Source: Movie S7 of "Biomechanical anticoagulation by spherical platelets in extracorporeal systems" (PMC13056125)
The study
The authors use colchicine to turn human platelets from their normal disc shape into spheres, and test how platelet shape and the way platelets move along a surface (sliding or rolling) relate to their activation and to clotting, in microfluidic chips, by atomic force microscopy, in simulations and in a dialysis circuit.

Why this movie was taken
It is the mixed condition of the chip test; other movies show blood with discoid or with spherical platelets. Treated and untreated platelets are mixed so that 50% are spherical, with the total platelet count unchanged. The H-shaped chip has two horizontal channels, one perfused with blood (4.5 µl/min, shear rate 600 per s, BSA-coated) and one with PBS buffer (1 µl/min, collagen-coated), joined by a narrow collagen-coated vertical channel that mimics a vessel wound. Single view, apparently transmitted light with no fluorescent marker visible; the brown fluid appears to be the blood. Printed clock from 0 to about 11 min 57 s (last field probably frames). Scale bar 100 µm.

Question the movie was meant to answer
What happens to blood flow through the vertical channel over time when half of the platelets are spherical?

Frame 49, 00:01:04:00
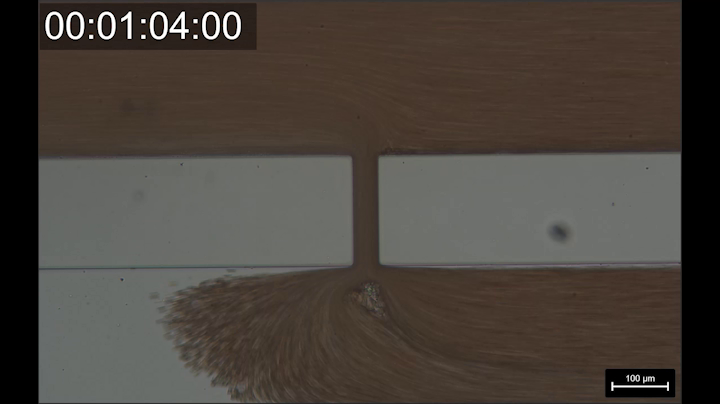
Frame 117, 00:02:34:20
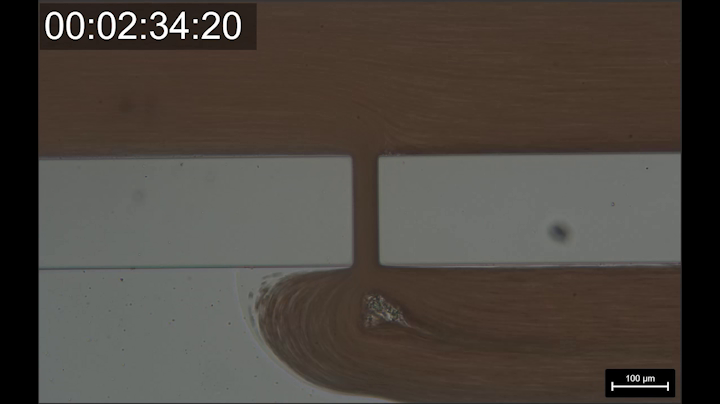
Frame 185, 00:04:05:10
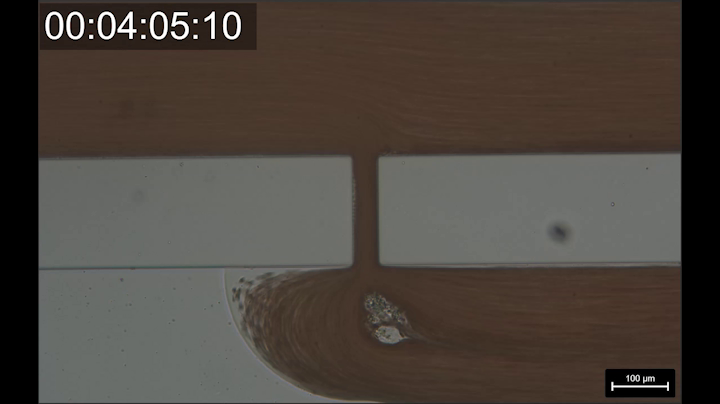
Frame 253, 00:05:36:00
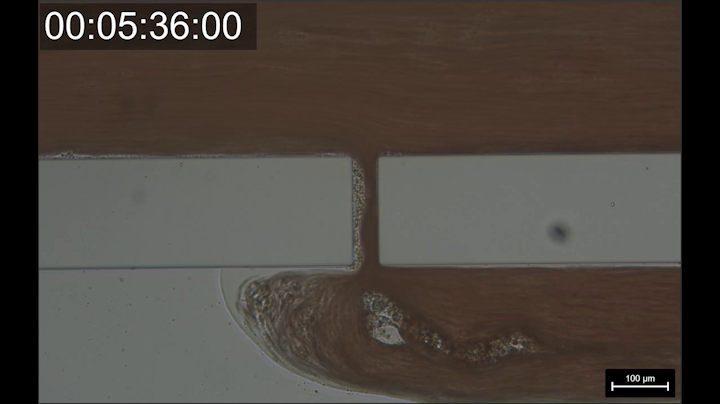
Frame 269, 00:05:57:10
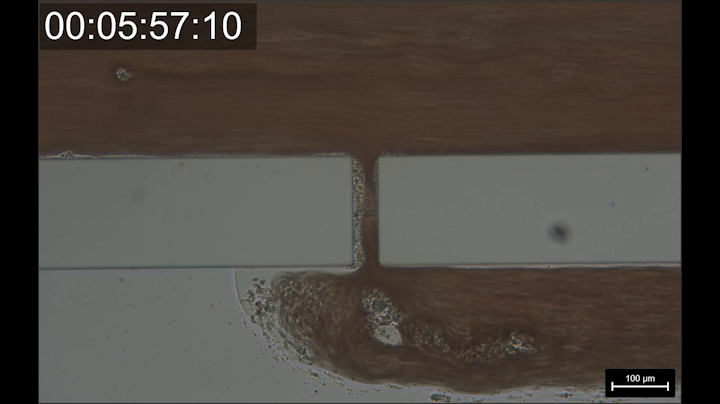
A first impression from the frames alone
A thrombus chain grows along the wake line of the anchored clump, and its far end appears first. Seen: from 1 min 4 s the expelled clump trails a thin line downstream. The line stays for minutes without visible growth. By 5 min 5 s a distinct aggregate sits roughly 200 µm downstream on about this line, with little between it and the clump. By 5 min 27 s to 5 min 36 s the gap has filled to form a sinuous chain. When blood clears at 6 min, the far mass holds the most haemoglobin-rich cells and the original clump the fewest. Known: older pathology describes thrombi with a platelet-rich head and a red-cell-rich tail. Inference: the wake may be a template, either because agonists from the clump (ADP, thromboxane, thrombin) run along one streamline, or because a strand of fibrin or von Willebrand factor trails there and catches cells. The distal-first order suggests capture or activation after a transit time rather than simple outward growth.

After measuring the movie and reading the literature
A drifting clot lodged downstream, then the gap filled
In one blood-clotting movie, a clump of cells suddenly stuck downstream of an older clot, close to its wake line, and over the next half minute the gap between the two filled to form a chain.

One chain in one movie, with no tracked flight and no labels: cause and mechanism are untested, and nothing here is claimed beyond this event.

About a minute into the mixed-platelet test, a plug leaves the narrow channel and anchors in the collagen-coated buffer channel, with a faint line trailing downstream. The first reader saw a chain form on that line, far end first. That order is right. The far site is empty until frame 221 and occupied at frame 222, roughly 220 µm downstream by the movie's scale bar, while the stretch between held no fixed material. A second node close behind the old clump becomes persistent about 25 s later, and the far mass extends upstream. Drift and splices do not explain it.

The far body did not grow from a visible seed: local texture matched its surroundings, then jumped from about 1.3 to 6.75. One frame earlier there was a blurred streak at the place; afterwards the body settled about 5 px downstream. This looks like a ready-made aggregate coming to rest. In the preceding 20 s, loose material moved more behind the old clump while control bands did not change, so the old clump is a plausible, unproven source.

The wake's role is weaker. Of four isolated abrupt arrivals the detector found, three of them checked frame by frame, only one lies on a downstream wake; one joined the old clump, and two lodged in the BSA-coated channel with no visible clump ahead. The wake line matches the body in the half minute before (y 343 against 338-343), but earlier lies 10 px away, and its trace is ambiguous. So one refuting condition is met in part: ready-made, though near the wake line. Capture rather than outward growth is supported. Agonist activation after a transit time is not. A tethering strand remains possible.

The composition claim needs correcting. The strongest red-cell absorption is in the upstream half of the far mass, about twice that of the first-lodged tip (0.067 against 0.032), and part of it fades later.

The chain repeats in neither other chip movie: the discoid movie has no comparable clump, and in the spherical movie a clump at the outlet stays compact for minutes. The source passages, Fig. 2 and SI Fig. S1 do not describe it. Embolism and aggregation in decelerating flow behind obstacles are known. I did not find this particular sequence, but searched only open papers with ten queries. It is a clear, modest, single example of ready-made clot lodging followed by infill.

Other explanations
(a) Tethered streamer, about 20%: a VWF, fibrin or platelet strand attached to the head carried or caught the far body. For: faint texture from head to streak at frame 221; the middle node later forms in between. Against: no strand is resolved; the line may be only a flow wake. Not separable from the best explanation without labels.
(b) Floor-attached aggregate hidden under flowing blood that suddenly became visible, about 10%. For: the collagen floor under the jet is covered with deposits when blood clears, and only tall bodies are visible in blood. Against: blurred streak, settling shift, no precursor signal.
(c) Agonist plume activating platelets after a transit time, about 5%: never directly tested; does not predict a 340 px body within one or two frames, and no gradual rise was found.
(d) Something else, about 5%. Continuous outward growth of visible material from the head came out against (empty gap, order). Splice, drift and focus artefacts were tested and not found.
Chance alignment with the wake is not excluded: one body, an uncertain line, and deposits elsewhere.

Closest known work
Nearest: PMC6763557 (passages opened), a review: decelerating flow downstream of a stenosis or thrombus favours platelet aggregation through VWF tethers, with platelets moving into the low-shear zone; it also covers rolling aggregates and emboli. Same: preference for a decelerated downstream zone. Differs: growth from individual platelets next to the obstacle at high shear. Left as new: only the sequence of one ready-made aggregate coming to rest about 200 µm behind an anchored clot, followed by infill.
PMC6627598 (passages opened): thrombi mainly at stenosis inlets/outlets, with cycles of unstable adhesion and embolism. Differs: fixed wall stenosis, no chain along one wake.
PMC8384252 (passages opened): thrombus composition and migration; the passages gave no head/tail account.
PMC2861630 (opened): no downstream tail in the passages returned.
PMC12687593 (abstract opening only): simulated VWF-platelet aggregates grow near the wall and lift into the flow; no re-lodging in the part read.
PMC13056125 (source, passages opened): not reported.

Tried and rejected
- Frame-to-frame correlation masks alone: blood streaks gave many false blobs; replaced by a texture threshold set on an off-wake control, which does detect the known head and known arrivals.
- Blanket arrival detector: most hits are moving blood edges or walls; 4 isolated bodies remain (124, 222, 266, 292), of which the arrivals of 3 were checked frame by frame (with 6, 8, 14).
- Upper clump as a second wake test: no persistent chain by eye in about 50 s; band texture rose on its line (1.08 to 2.11 at x 140-200) against 0.94 to 1.22 in a control band, which may be only flow disturbance. Inconclusive.
- Wake darkness as proof of a strand: depth about 2-3 grey levels against a 1-1.5 SD, and the trace jumps between two minima. Not proof.
- Reader's tip-richest-in-red-cells reading: not supported.

